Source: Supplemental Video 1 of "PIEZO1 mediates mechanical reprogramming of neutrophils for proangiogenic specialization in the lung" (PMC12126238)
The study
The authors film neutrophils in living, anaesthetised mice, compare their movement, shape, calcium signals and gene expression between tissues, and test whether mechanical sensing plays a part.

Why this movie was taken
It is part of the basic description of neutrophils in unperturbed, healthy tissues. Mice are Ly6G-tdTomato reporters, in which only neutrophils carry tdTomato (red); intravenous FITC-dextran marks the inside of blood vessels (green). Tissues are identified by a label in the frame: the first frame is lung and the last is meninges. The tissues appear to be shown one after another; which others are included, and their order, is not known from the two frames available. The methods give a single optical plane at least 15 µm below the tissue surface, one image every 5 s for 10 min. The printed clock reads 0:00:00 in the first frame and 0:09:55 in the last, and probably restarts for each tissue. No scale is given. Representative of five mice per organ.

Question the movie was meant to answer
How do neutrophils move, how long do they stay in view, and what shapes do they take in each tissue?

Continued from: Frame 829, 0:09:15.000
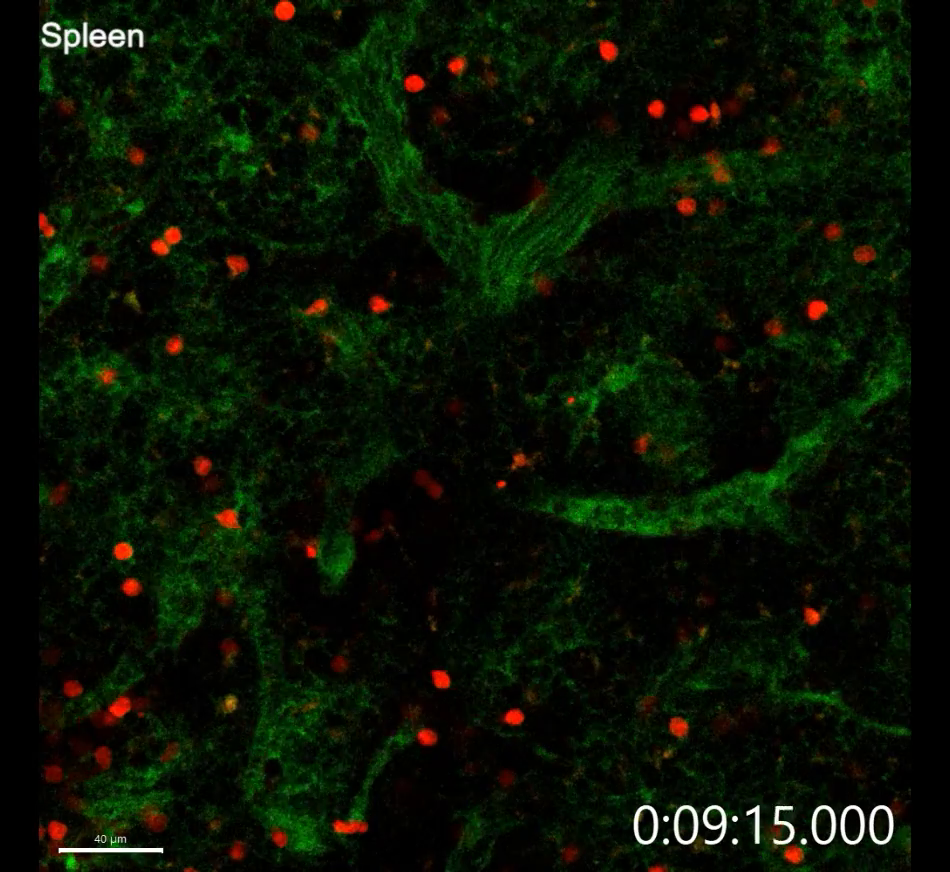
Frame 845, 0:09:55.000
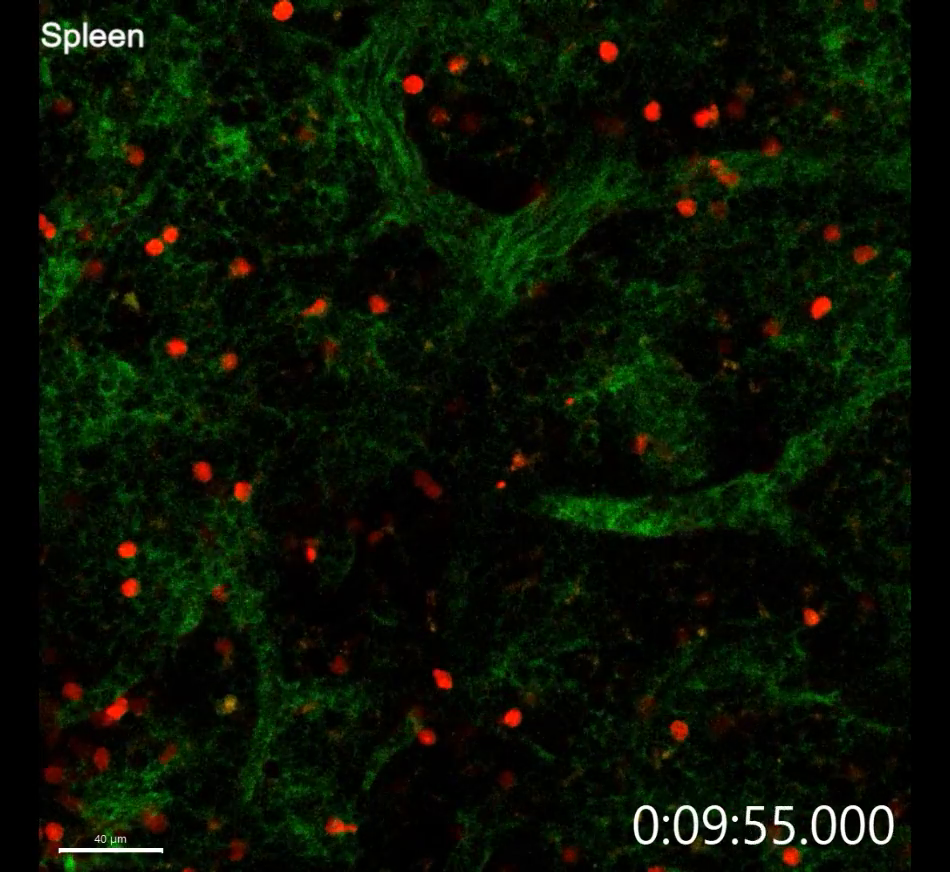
The spleen recording ends with most neutrophils still lodged and with its clearest crawling cell. In the parenchyma to the left, one neutrophil advances about 12 µm in 40 seconds, roughly 18 µm/min. It is wedge-shaped at first, then carries a tapered tail behind it at 9:40 and 9:45, and rounds up as it slows by 9:55. The trailing tail suggests active actomyosin-driven crawling rather than passive carriage, although its path could still be set by the reticular mesh.

Other cells turn over faster. A neutrophil at the left sharpens and enlarges by 9:25 but is gone by 9:30, and another appears nearby by 9:40 and stays. In the tissue wedge between the branched vessel's two arms, outside the flowing channel, a bright cell appears at 9:25, lies about 12 µm away at 9:30, and a dim one then sits close by to 9:55. That fits a cell carried briefly and lodging at the edge of the optical plane, or two separate cells. Dextran-filled profiles fade and partly return, so breathing-related focus shifts could explain some of these.

Most other bright cells hold within a few micrometres and remain rounded. Flow streamlines persist and no swarm forms.

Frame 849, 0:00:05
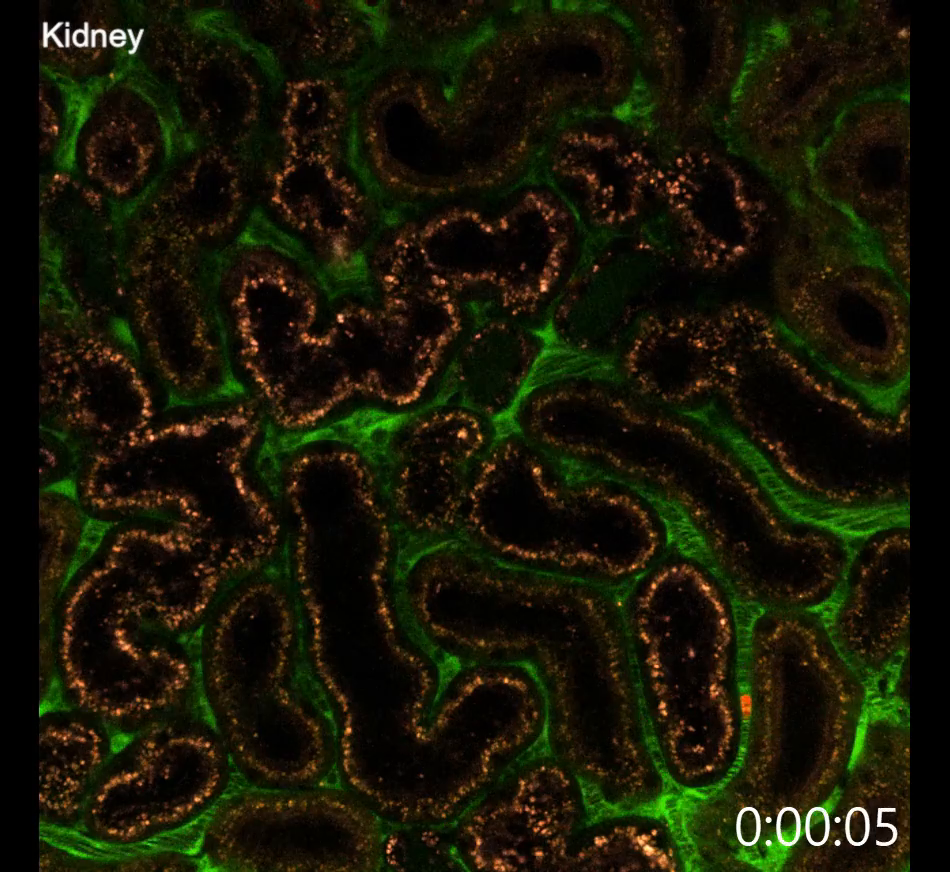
The movie now moves to resting kidney cortex, where neutrophils are sparse and appear confined to peritubular capillaries. Dextran-filled capillaries wrap the tubules. The granule-rich tubules are probably proximal, their specks being autofluorescent lysosomes rather than tdTomato, and the darker interiors are lumens. Fine ladder-like striations in the capillaries differ between the two frames and are probably unlabelled red cells passing during the scan, so blood appears to be flowing.

Only two neutrophils are clear at 0:00:00, against forty or more in the spleen view, which fits a small resting pool, though field size may differ. The one beside a rounded tubule at upper right is gone by 0:00:05, most simply carried off by flow, as it is too fast for crawling and the tubules have not moved. The other, next to an oval tubule, stays put. It is short, rod-like and nearly spans its narrow capillary, so confinement probably shapes it and slows it. Five seconds cannot separate a pause from firm adhesion.

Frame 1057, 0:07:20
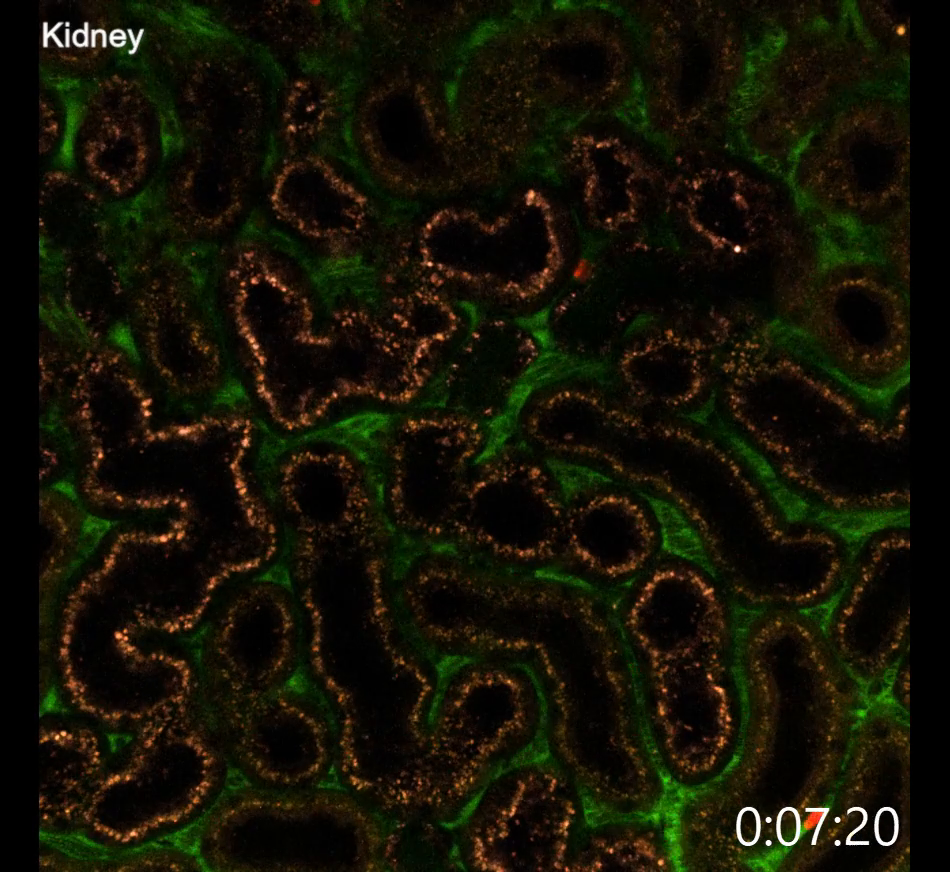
The resting kidney lets most neutrophils pass after pauses of up to a minute and holds only an occasional one. The rod-shaped cell beside the oval tubule keeps its place for about fifty seconds and is gone by 0:55. Its capillary stays open and striated by passing red cells, so this was a brief pause rather than lasting adhesion.

One neutrophil does lodge. It arrives at 1:35, stretched out in the capillary between the notched upper tubule and a darker, granule-poor one, shifts about a cell length over the next few images while shortening, then keeps that site to 7:20, more than five minutes. It stays compact and slightly elongated without crawling away. Dextran is visible in the channel before it arrives and beside it afterwards, so the vessel was perfused when the cell entered; whether adhesion or a tight fit holds it is unclear.

Others pause and go. One stays at the right for about forty seconds near 3:00. Another holds in the capillary on the opposite side of the oval tubule from 6:45, is met end to end by a second at 7:10, and both are gone by 7:20, most simply carried off together by flow. Many others last a single image. Tubule profiles gradually narrow or split as the optical plane shifts, so focus could explain some turnover. No cluster forms.

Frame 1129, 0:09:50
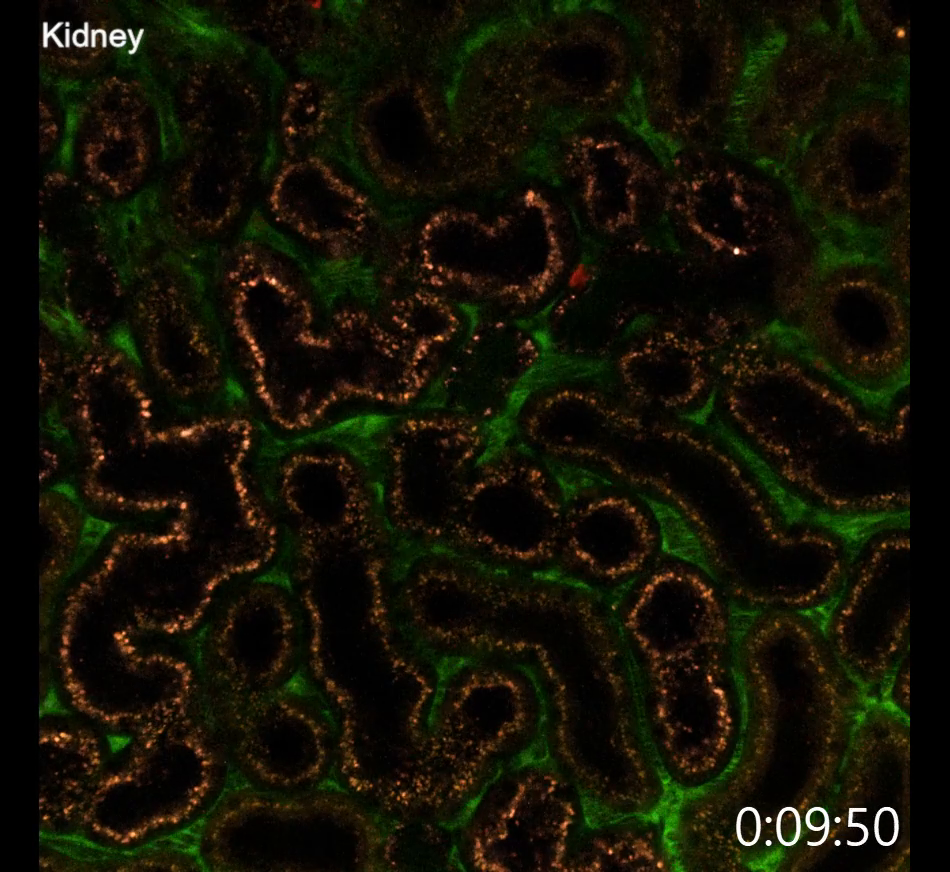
The resting kidney keeps its one clearly lodged neutrophil while the few others seen come and go. The cell beside the notched tubule holds its site to 9:50, extending its apparent stay to over eight minutes. It shifts back and forth by less than a cell length and goes from blocky to more angular, without a long protrusion or sustained crawling. It dims at 8:10 and recovers by 8:35, probably by dipping partly out of the optical plane. Adhesion or trapping in a narrow capillary could each hold it.

A bright neutrophil in a capillary at lower right at 7:20 is gone by 7:30, probably carried off by flow. Another, dim, shows beside the rounded tubule at the right at 9:00, with only faint traces at 8:35 and 9:50, so it could be a brief pause or a cell at the edge of focus. A sliver at the top edge at 7:20 and 9:50 may be a second retained cell.

Capillary striations persist and tubule outlines barely change, so blood is still flowing and focus drift explains less here than before.

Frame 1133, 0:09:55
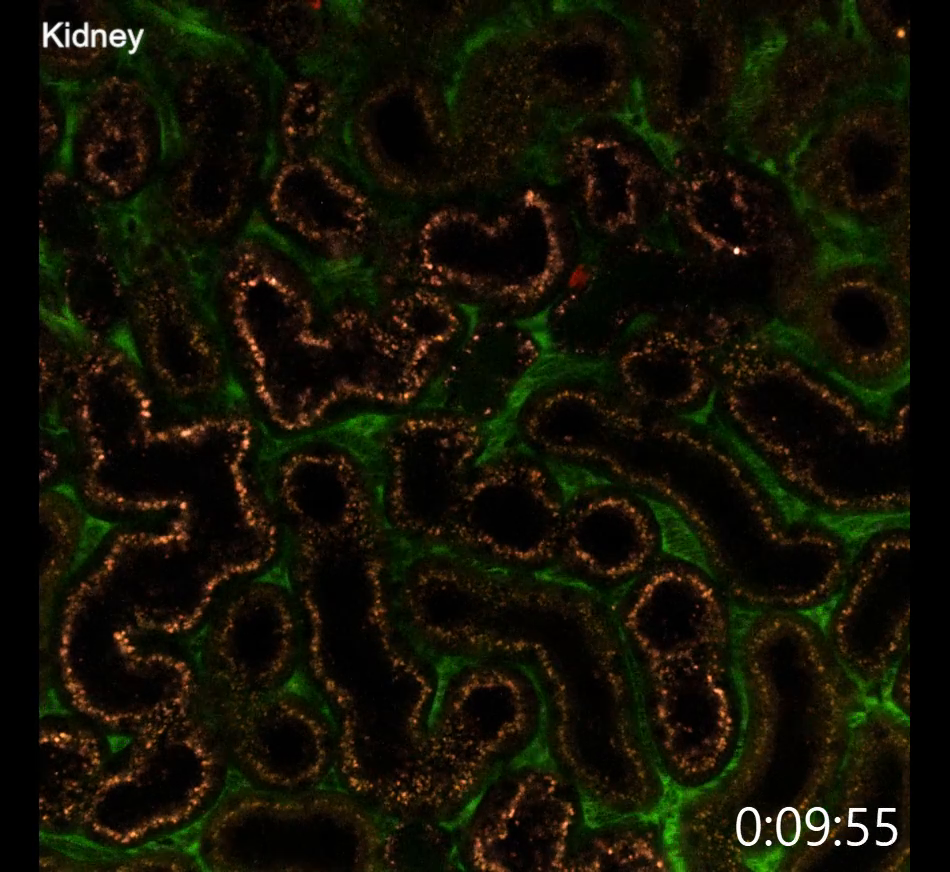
The kidney recording ends with no visible change in its neutrophils over these five seconds. The cell lodged beside the notched tubule keeps its site and its short, angular outline, with no new protrusion, so its apparent stay reaches about eight and a third minutes. The sliver at the top edge also remains. The faint trace beside the rounded tubule at the right is no longer distinct, but it was too weak to count as a departure.

Red-cell striations in the dextran-filled capillaries differ again while the tubules hold still, so blood is still flowing through most of the cortex. Dextran is faint around the lodged cell, but it has dimmed across the whole field during the recording, so this does not show stalled flow there: adhesion, a tight fit or locally slow flow could each hold the cell. Overall, this resting kidney view shows few neutrophils, mostly visits of under a minute, one prolonged stay and no sustained crawling or clustering.

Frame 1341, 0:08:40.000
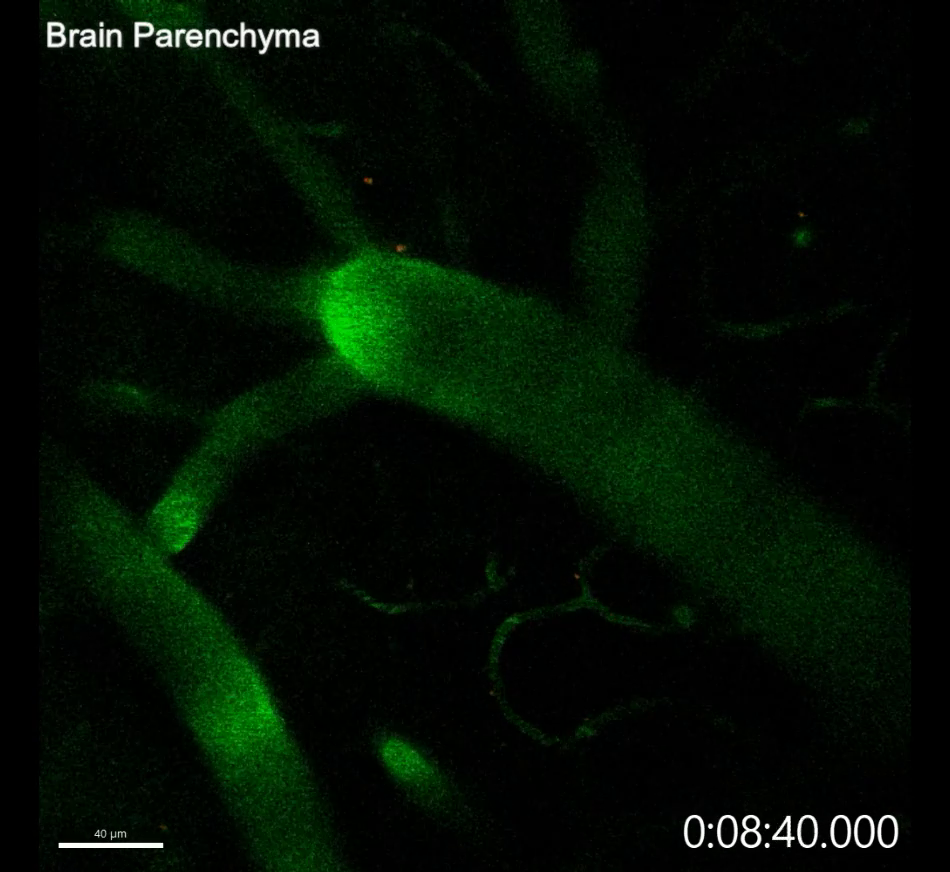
The movie now moves to resting brain parenchyma, where no neutrophil lodges or crawls in any frame sampled from 1:25 to 8:40. Several branches join a trunk roughly 50 µm wide, suggesting a venule or small vein, with capillaries about 4–5 µm across nearby. FITC-dextran stays inside these vessels, consistent with an intact blood–brain barrier. Fine bands in one capillary shift between samples and are probably unlabelled red cells, so the absence is unlikely to reflect stopped flow.

The few specks beside the trunk are only about 2–4 µm across and stay fixed. They are probably autofluorescent granules, perhaps in perivascular macrophages, rather than neutrophils.

In other work, resting brain endothelium displays little of the adhesion machinery that captures neutrophils, which could explain why none is retained, unlike in spleen or lung. Cells carried quickly by flow could still pass between samples, so this shows no visible retention, not an absence of neutrophils from the blood.

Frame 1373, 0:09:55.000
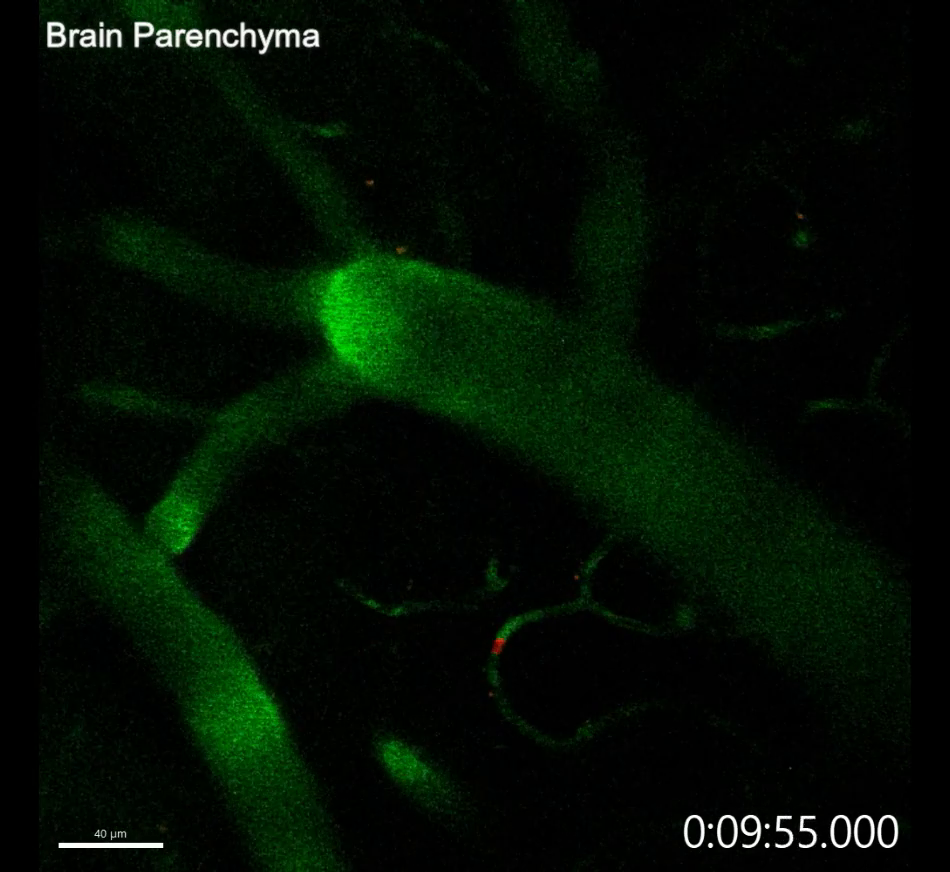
The resting brain now shows neutrophils being carried through one of its capillaries, with none lodging. At 9:35 a neutrophil fills the looping capillary at its bend, stretched to about 9 µm along it in broken bands. Five seconds later the bend is empty and a longer, fainter body, in two pieces, lies beyond the capillary junction, about 60 µm along the vessel. If it is the same cell, it averaged roughly 12 µm/s, far too fast for crawling and fitting passive carriage by flow. It is gone by 9:50, and a second, shorter neutrophil, about 6 µm long, is caught at nearly the same bend at 9:55.

The dextran is brighter just ahead of the cell, on the junction side, at 9:35 and again at 9:55. That fits a cell moving more slowly than the red cells and leaving a red-cell-poor plasma gap in front of it. Each is probably moulded by a vessel narrower than its resting diameter, and the banding probably reflects movement during the scan. Two sightings at one bend could mean brief slowing there from a tight fit, but could be chance.

This supports my earlier caution: neutrophils do circulate here. Dextran remains intravascular, and no cell enters the parenchyma.

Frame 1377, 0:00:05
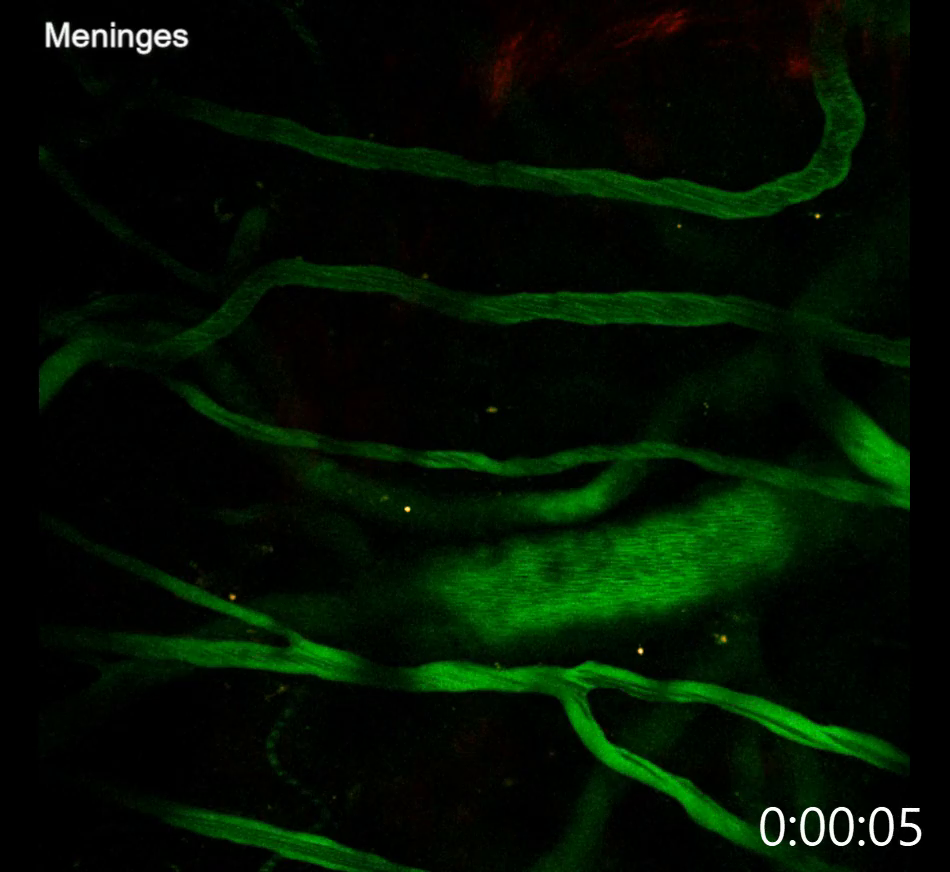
The movie now moves to the resting meninges, where no neutrophil is clearly visible in this single frame while blood appears to flow freely. Long, sparsely branched vessels run roughly parallel, with deeper ones blurred beneath. Fine streaks follow the vessel axes, as expected of unlabelled red cells drawn out during the scan. A narrow capillary at lower left looks beaded, probably because red cells pass in single file between plugs of plasma. FITC-dextran shows no obvious leak, fitting uninflamed vessels, though the meningeal layer cannot be identified.

The small specks between vessels appear in both channels, so they are probably autofluorescent granules, perhaps in resident macrophages. The diffuse, fibrous signal at the upper edge lacks cell outlines and is probably autofluorescent connective tissue rather than tdTomato neutrophils. Two dark patches in the broadest vessel could be unlabelled cells or shadows from overlying tissue.

Many of these vessels look too wide to trap neutrophils by size, so retention here would probably need adhesion. One frame cannot exclude fast transit.

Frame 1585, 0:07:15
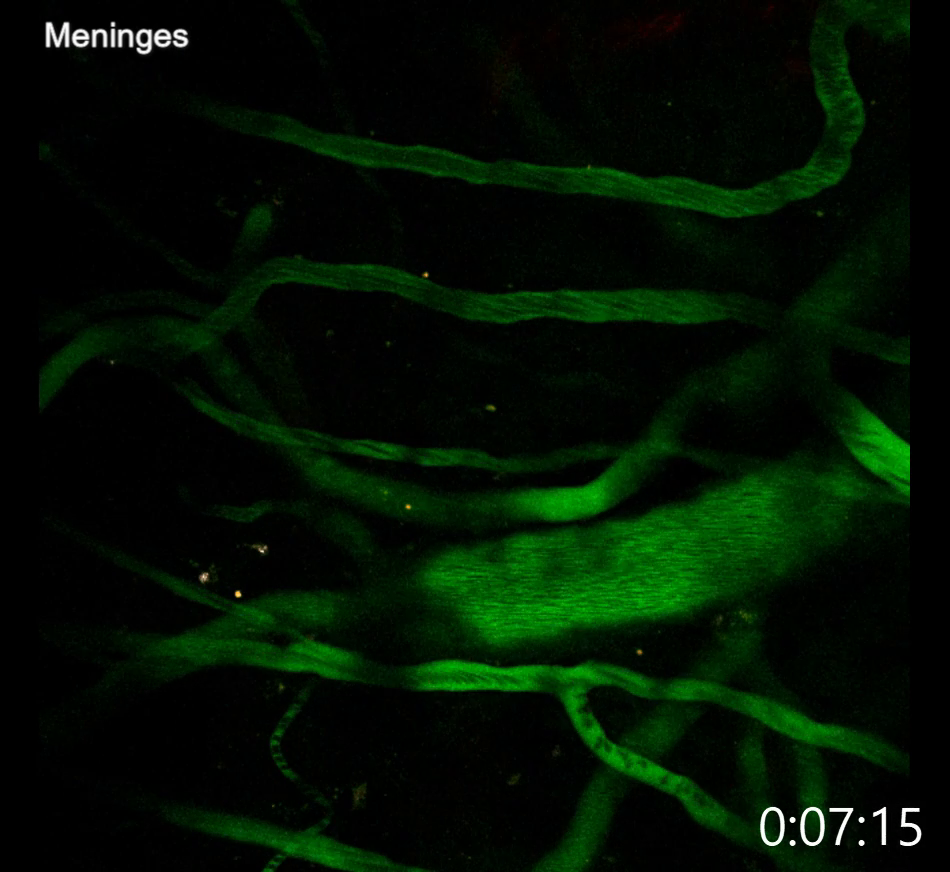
The resting meninges capture no neutrophils over seven minutes, although flow carries them through repeatedly. Thin tdTomato streaks, some broken into segments, lie along the flow in the broadest vessel at 0:55, 2:00, 2:50, 3:55, 4:20 and 4:40; others show in the vessel at the field's edge at 0:15 and in a parallel vessel at 6:10. Each lasts one image, as expected of neutrophils crossing the beam within a few scan lines, so their drawn-out form reflects speed, not true shape. This fits wide vessels with weakly adhesive resting endothelium.

One forked vessel has uneven flow. In its lower branch, red cells draw out into streaks at 0:00:05, show as separate dark bodies at 1:10, streak again at 2:25, and are sparse in nearly clear plasma around 3:35 and 4:50. Streaks return by 6:00, then separate cells at 7:15 while the parent vessel still looks streaked. Discrete outlines suggest slower flow during the scan. In the plasma-rich spells the parent and upper branch also carry fewer red cells, so the shortage probably arises upstream, perhaps from changing tone or, as a guess, anaesthesia.

The dark patches in the broadest vessel stay fixed, so they are probably shadows. The fibrous signal fades and deeper vessels sharpen, so the focal plane is shifting; the brightening specks near the left-hand vessel are probably autofluorescent cells coming into focus, not arriving neutrophils.

